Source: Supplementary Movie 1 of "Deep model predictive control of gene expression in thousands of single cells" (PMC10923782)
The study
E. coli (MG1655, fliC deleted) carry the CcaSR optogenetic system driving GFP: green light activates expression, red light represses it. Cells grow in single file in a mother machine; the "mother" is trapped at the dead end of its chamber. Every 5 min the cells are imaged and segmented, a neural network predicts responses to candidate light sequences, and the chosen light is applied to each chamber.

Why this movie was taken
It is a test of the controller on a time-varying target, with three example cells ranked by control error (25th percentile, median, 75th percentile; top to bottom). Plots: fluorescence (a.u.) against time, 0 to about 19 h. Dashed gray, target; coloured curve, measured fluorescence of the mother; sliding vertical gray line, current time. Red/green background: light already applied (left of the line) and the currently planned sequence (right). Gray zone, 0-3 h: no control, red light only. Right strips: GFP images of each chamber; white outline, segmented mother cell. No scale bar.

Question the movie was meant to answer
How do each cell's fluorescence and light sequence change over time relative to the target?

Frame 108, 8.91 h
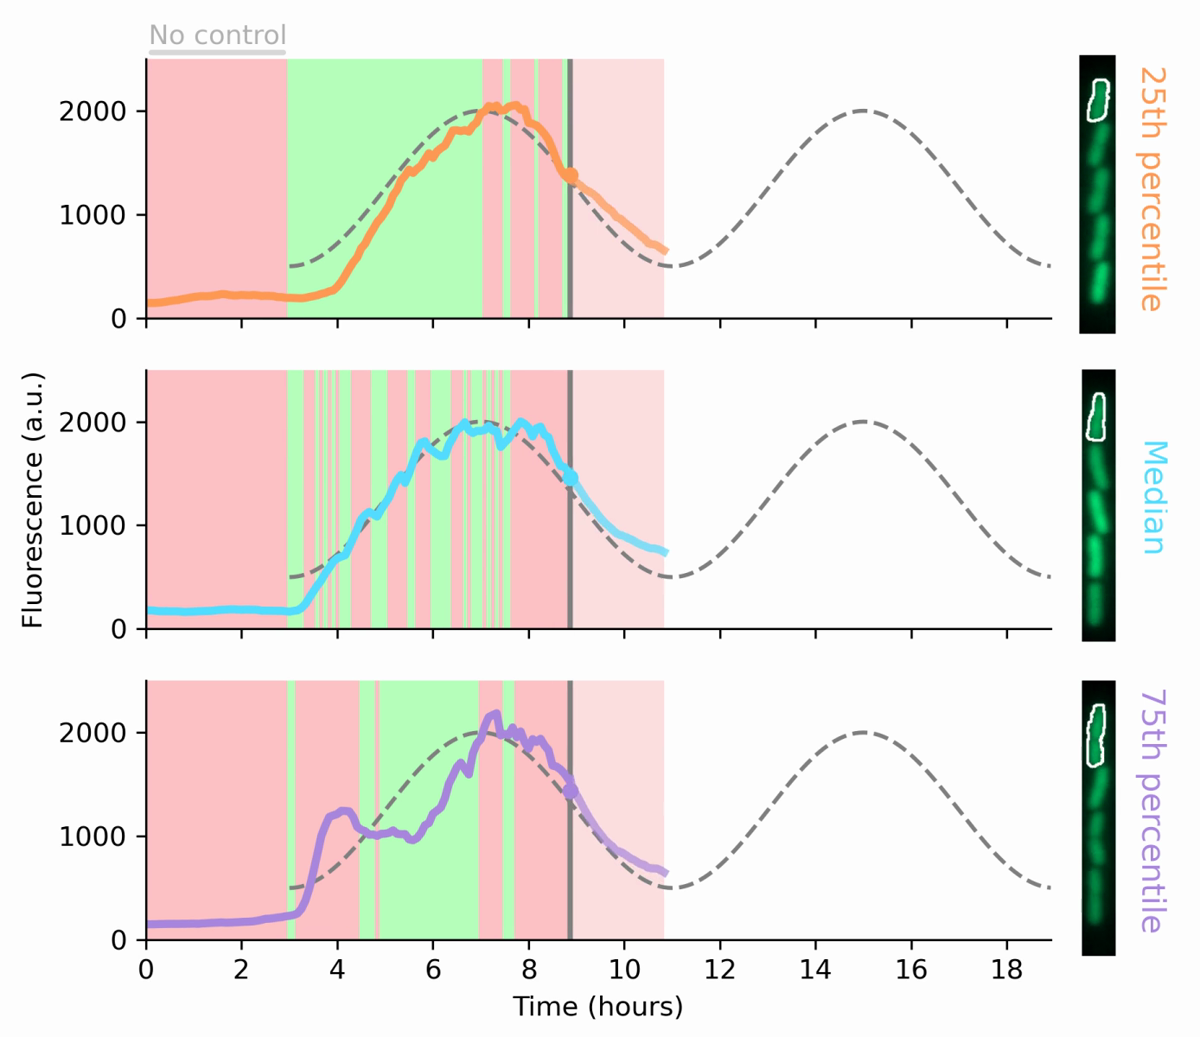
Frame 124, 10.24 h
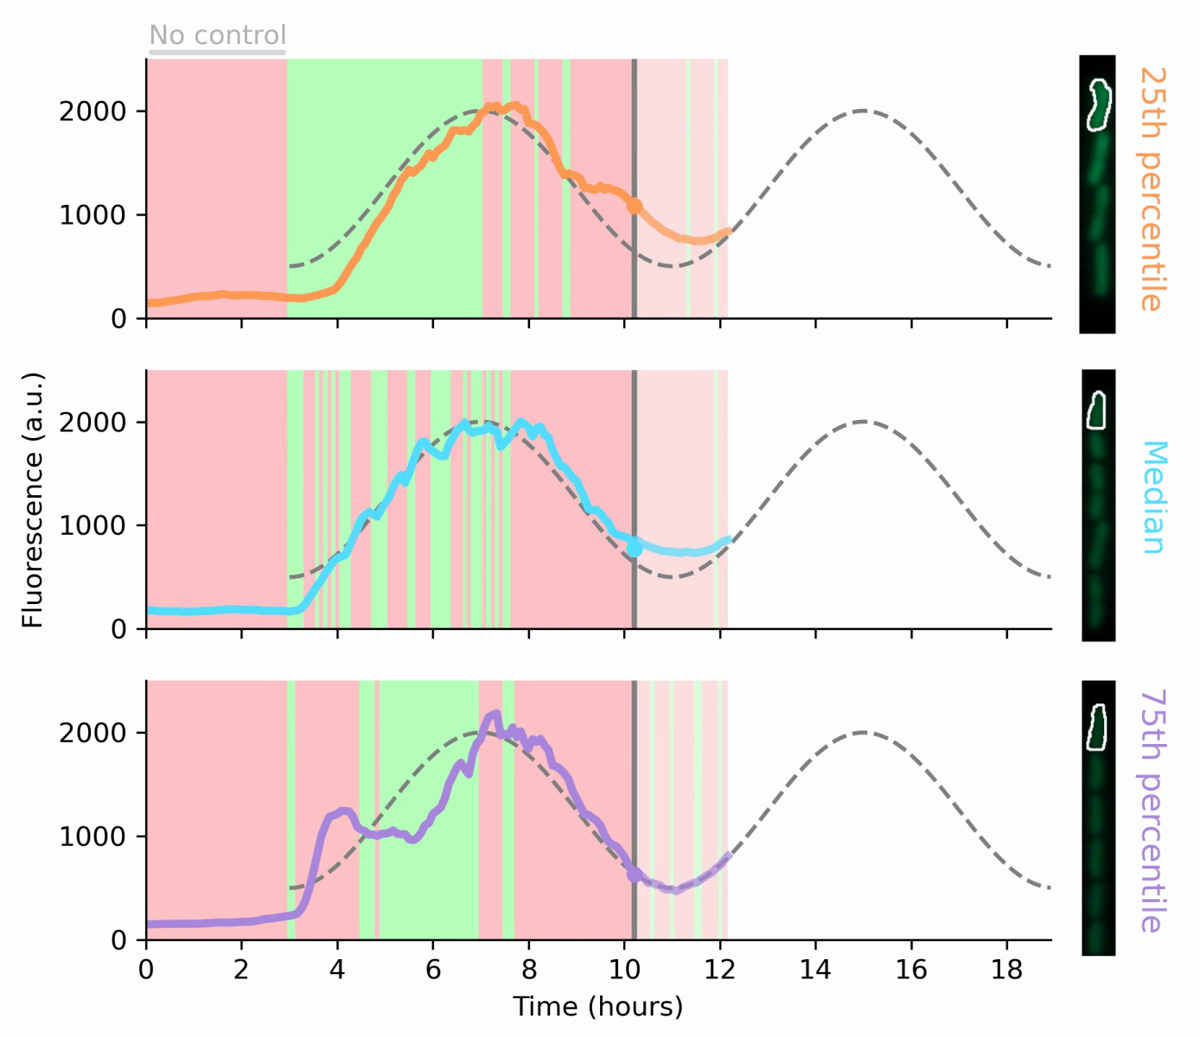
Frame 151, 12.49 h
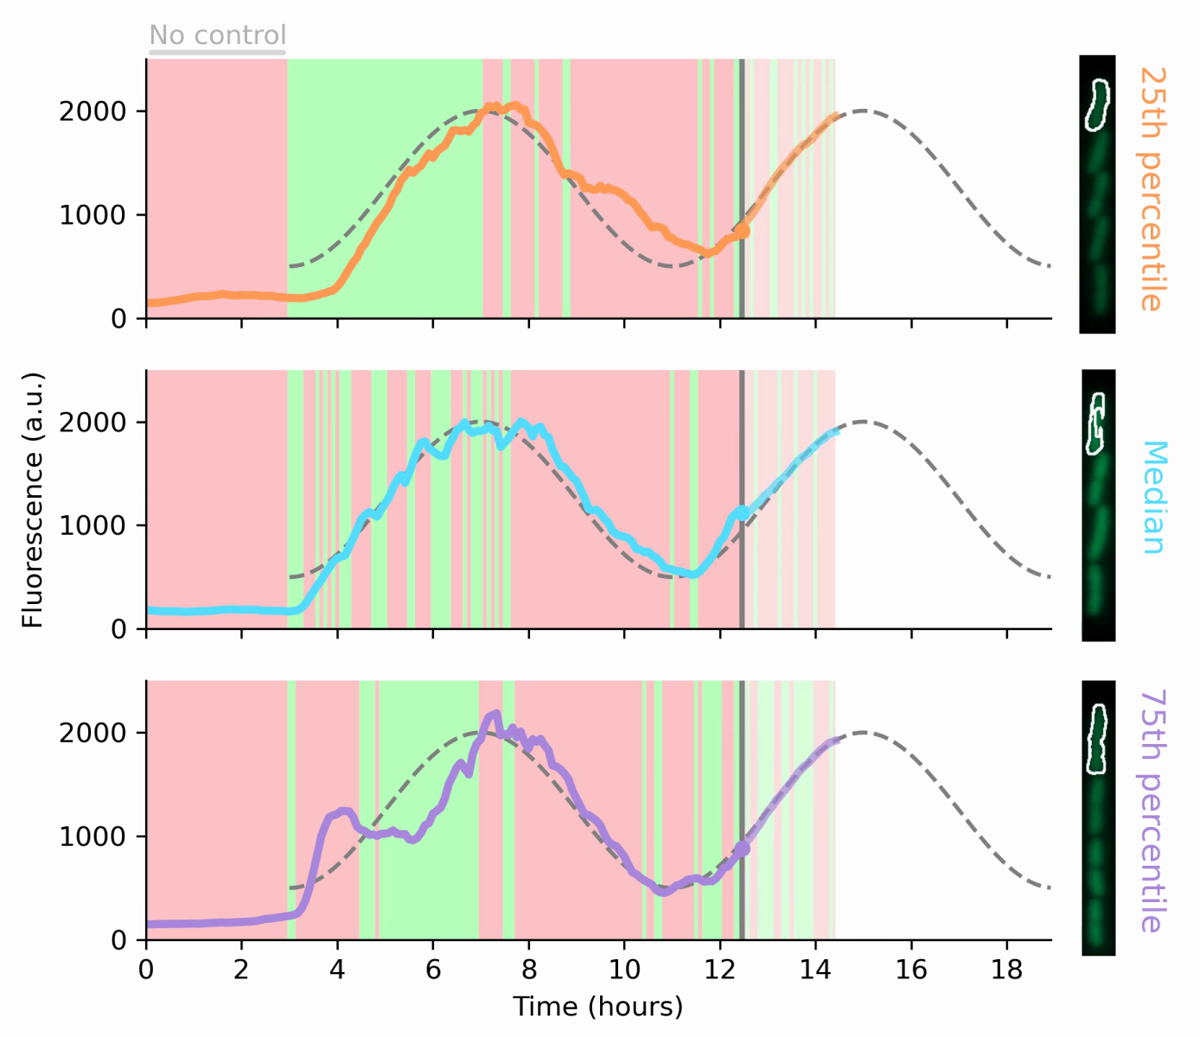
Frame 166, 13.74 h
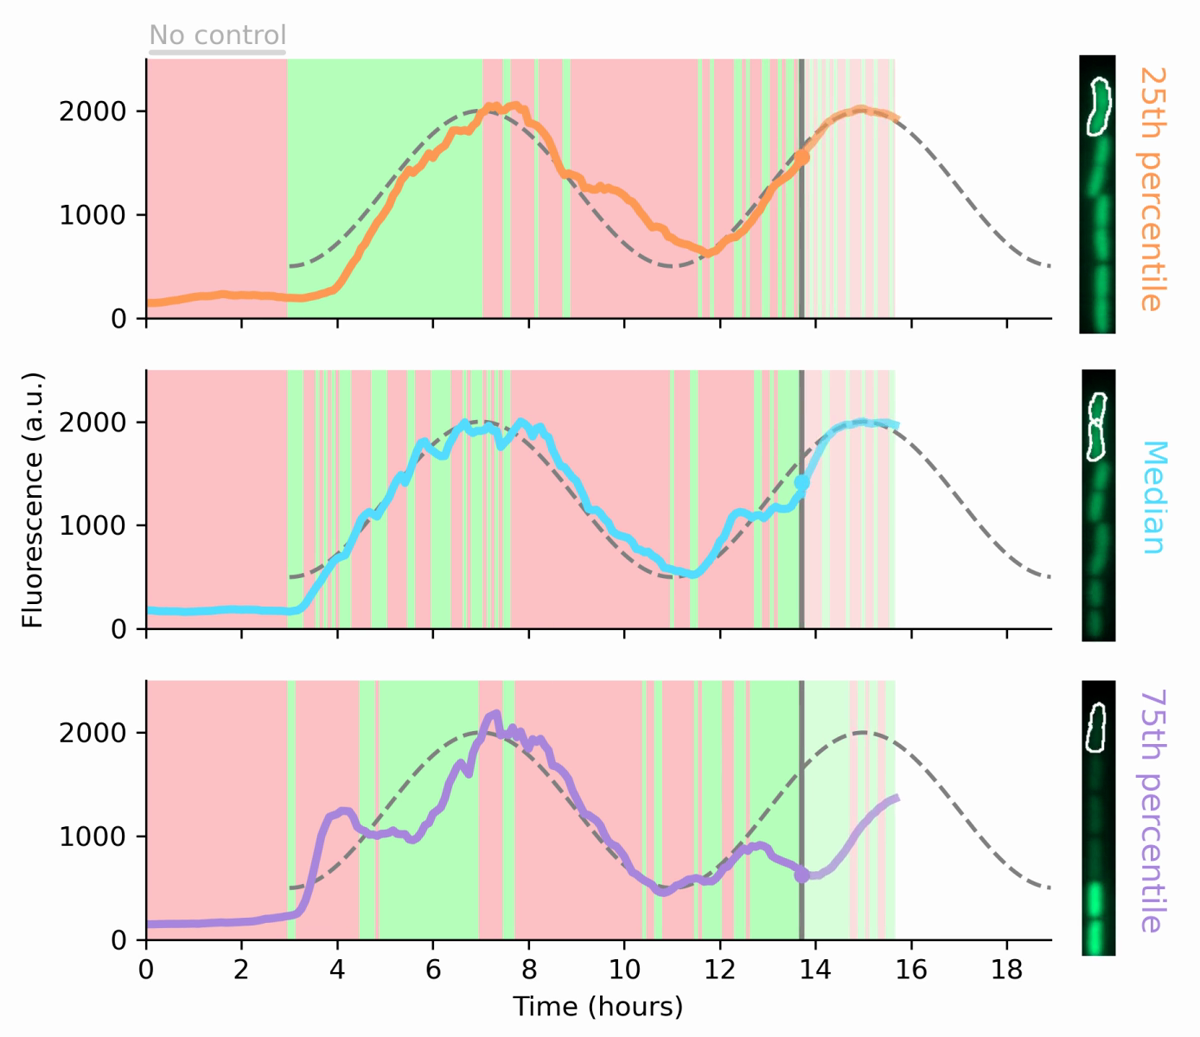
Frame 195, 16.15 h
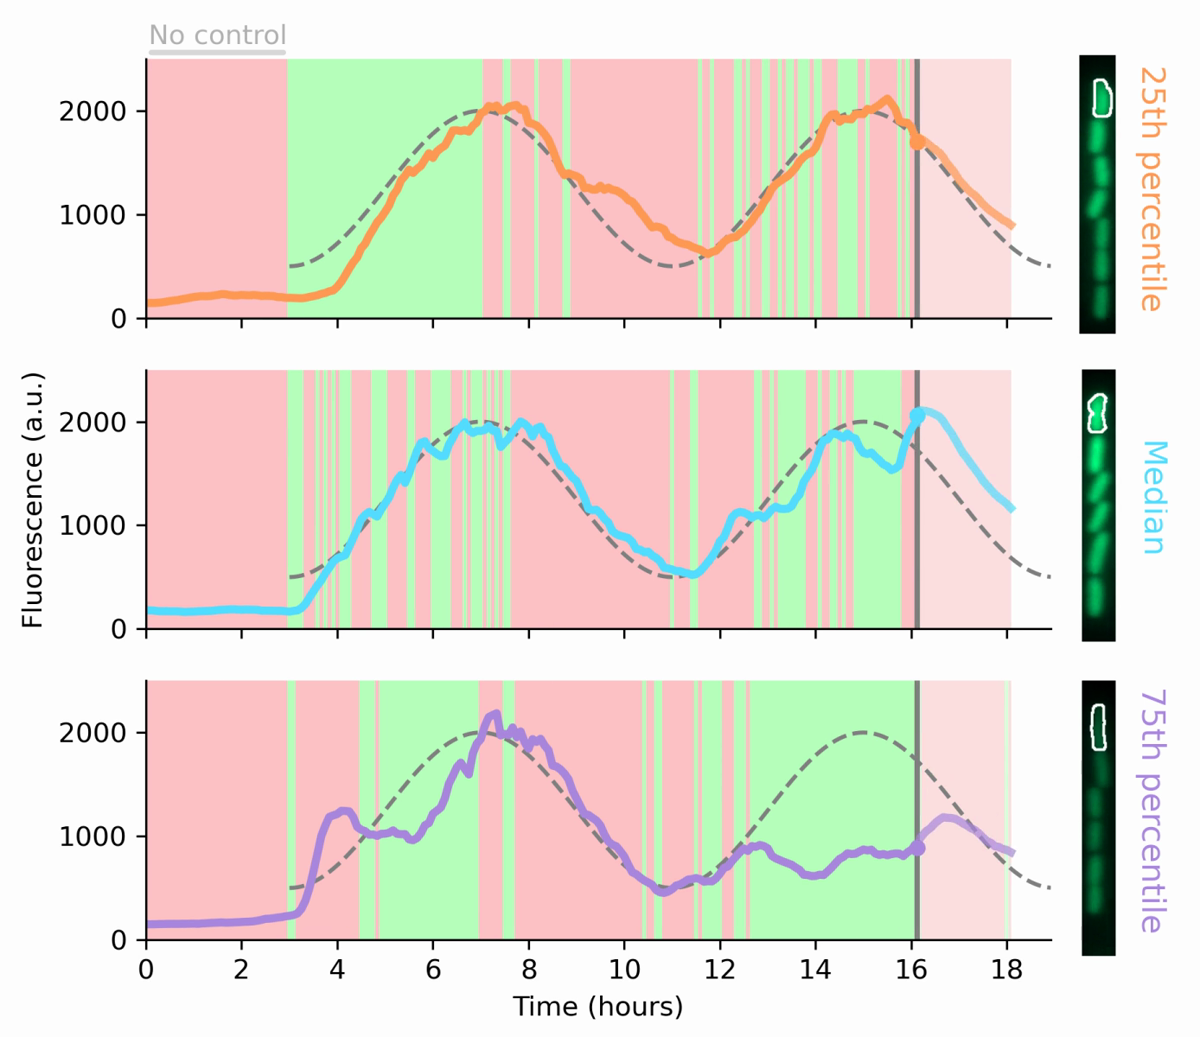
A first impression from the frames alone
Sisters that start equally bright split into a strong and a weak GFP lineage under the same green light. Seen: under unbroken green, the daughter separating near 12.6 h starts about as bright as the mother. By 13.5-13.74 h its progeny near the exit are about three times brighter, while the mother falls from about 910 to 640 a.u. and its next daughter stays dim. Inference: the shared light makes illumination failure unlikely, and the two branches then pass on their output levels. Uneven partition of plasmid copies or of CcaS/CcaR at one division could set this. So could expression noise arising soon after it. Why it matters: the split happens within about one hour, yet the weak state then lasts for hours.

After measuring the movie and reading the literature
Sister bacteria split into bright and dim branches
In one of 74 tracked divisions, two sister bacteria that looked equally green at birth, in the same chamber under the same programmed light, became about threefold different in brightness within about 70 minutes, and the next cells each produced resembled their own branch.

What causes the split is untested: this strain has no plasmid marker, tagged sensor or constitutive reporter. What is seen is one clear event, the largest of 74 tracked mother divisions and the only one reaching twofold within an hour.

Green values inside the mother's outline follow the plotted fluorescence almost perfectly (r = 0.998), so untracked cells in the strip can be read on the same scale. The mother divides at 12.57 h. The sisters are equal then (874 and 889 a.u.), stay within 16% for 25 minutes, and then part: 743 against 1451 at 13.4 h, and 647 against at least 2092 at 13.74 h. The bright exit cells do descend from that daughter, and her two products match within 10%. The mother's next daughter is dim like her.

Two corrections follow. The change is two-sided: an older clone in the same chamber stays between the branches. And weakness is not faithfully inherited: the mother is weak for about three hours, yet her line later makes bright branches again.

Shared light and moving cell-boundary borders make optics unlikely; green comes from a constant LED ring and only red is projected. Growth is not enough: the dim daughter elongates as fast as the bright branch, while output differs about eightfold between mother and bright branch. The mother does grow about a quarter more slowly, so some ageing effect remains possible.

The likeliest reading is ordinary expression noise remembered for a generation or two. For uneven sharing at that division: each sister's products resemble her, and the pair's mean output (about 1600 a.u./h) is near the aunt clone's (about 1440). Against it: there is no jump at birth, the spread over 74 divisions grows smoothly, the second weak cell has 1.8 times the mother's output, and the conservation check is one event, chosen afterwards and dependent on the window. Drift soon after division is equally good. The controller watches only the mother and keeps green on while she is weak, which makes responsive relatives overshoot.

The paper plots this mother (Fig. 3C) and notes sudden changes in responsiveness (Fig. S3), but follows no daughters. The kind is known: sister E. coli with plasmid GFP start equal and diverge within two cell cycles (PMC7932692), and an earlier CcaSR controller models drifting responsiveness (PMC5688142). What remains new is one unusually large example under light feedback.

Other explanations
1) Noise arising soon after division, no special partition event: about 40%. For: smooth growth of spread with age (74 divisions). Against: M with Db, and Da's two products, move together (1 event).
2) Feedback selection, why it is visible rather than a separate cause: likely contributes (about 75%). A mirror wedge, dim outer cells below a rising mother, is seen in the median chamber (frames 142-148, far/mother 0.35-0.65). Not tested against an open-loop movie.
3) Old-pole ageing or light damage of the mother: about 15%. For: M elongates about 25% more slowly than D and Db and has lower output than Db. Against: Db grows as fast as D yet is dim; the mother had reached about 2100 a.u. earlier; no consistent bias over 74 divisions (late median log2 -0.02).
4) Light or optics: under 3%. Green comes from the constant LED ring and only red is projected; borders follow cells; outer cells can be dimmer. The actual light dose per cell was not measured.
5) Complete plasmid loss: under 5%; M recovers to about 1190 at frame 203.
6) Display scaling: under 1% (r = 0.998).

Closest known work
NEAREST, PMC7932692 (Vashistha et al., eLife 2021; opened): sister E. coli in a mother-machine-like device; GFP from a medium-copy plasmid is equal at separation and diverges within two cell cycles. Same organism, plasmid GFP, equality at birth and time scale. Differs: constitutive or lac promoter, averages over many pairs, no light feedback. What is left as new: one large example in a light-driven circuit under mother-only feedback.
PMC5688142 (Chait et al. 2017; opened): related CcaSR plasmids in a mother machine; 'responsiveness' varies between cells and in time; plasmid loss discussed. No sister comparison in the passages read.
PMC10960800 (opened): random replication and segregation of ColE1-type plasmids gives GFP heterogeneity in MG1655; no light circuit.
PMC7935883 (opened): copy-number distributions explained by uneven partitioning plus copy control; not sister pairs of this circuit.
PMC3902917 (title and abstract only): high-copy plasmids randomly partitioned.

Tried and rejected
First segmentation failed because the strip border was taken as the outline; fixed in a check. Far/near brightness ratio mixes lineages and is not evidence by itself. The tracker finds the frame-152 split as the largest of 74, but gives only 0.36 and 0.13-0.54 for the later branches that hand reading shows as strong, partly because its window ends before they peak; it also has an early offset of about +0.1 in this chamber. Growth-only explanation rejected: giving D the mother's growth rate still leaves a 6.9-fold output difference. A general claim that such splits are frequent was dropped: only 3 of 74 exceed |log2| 0.5 by 60 min.

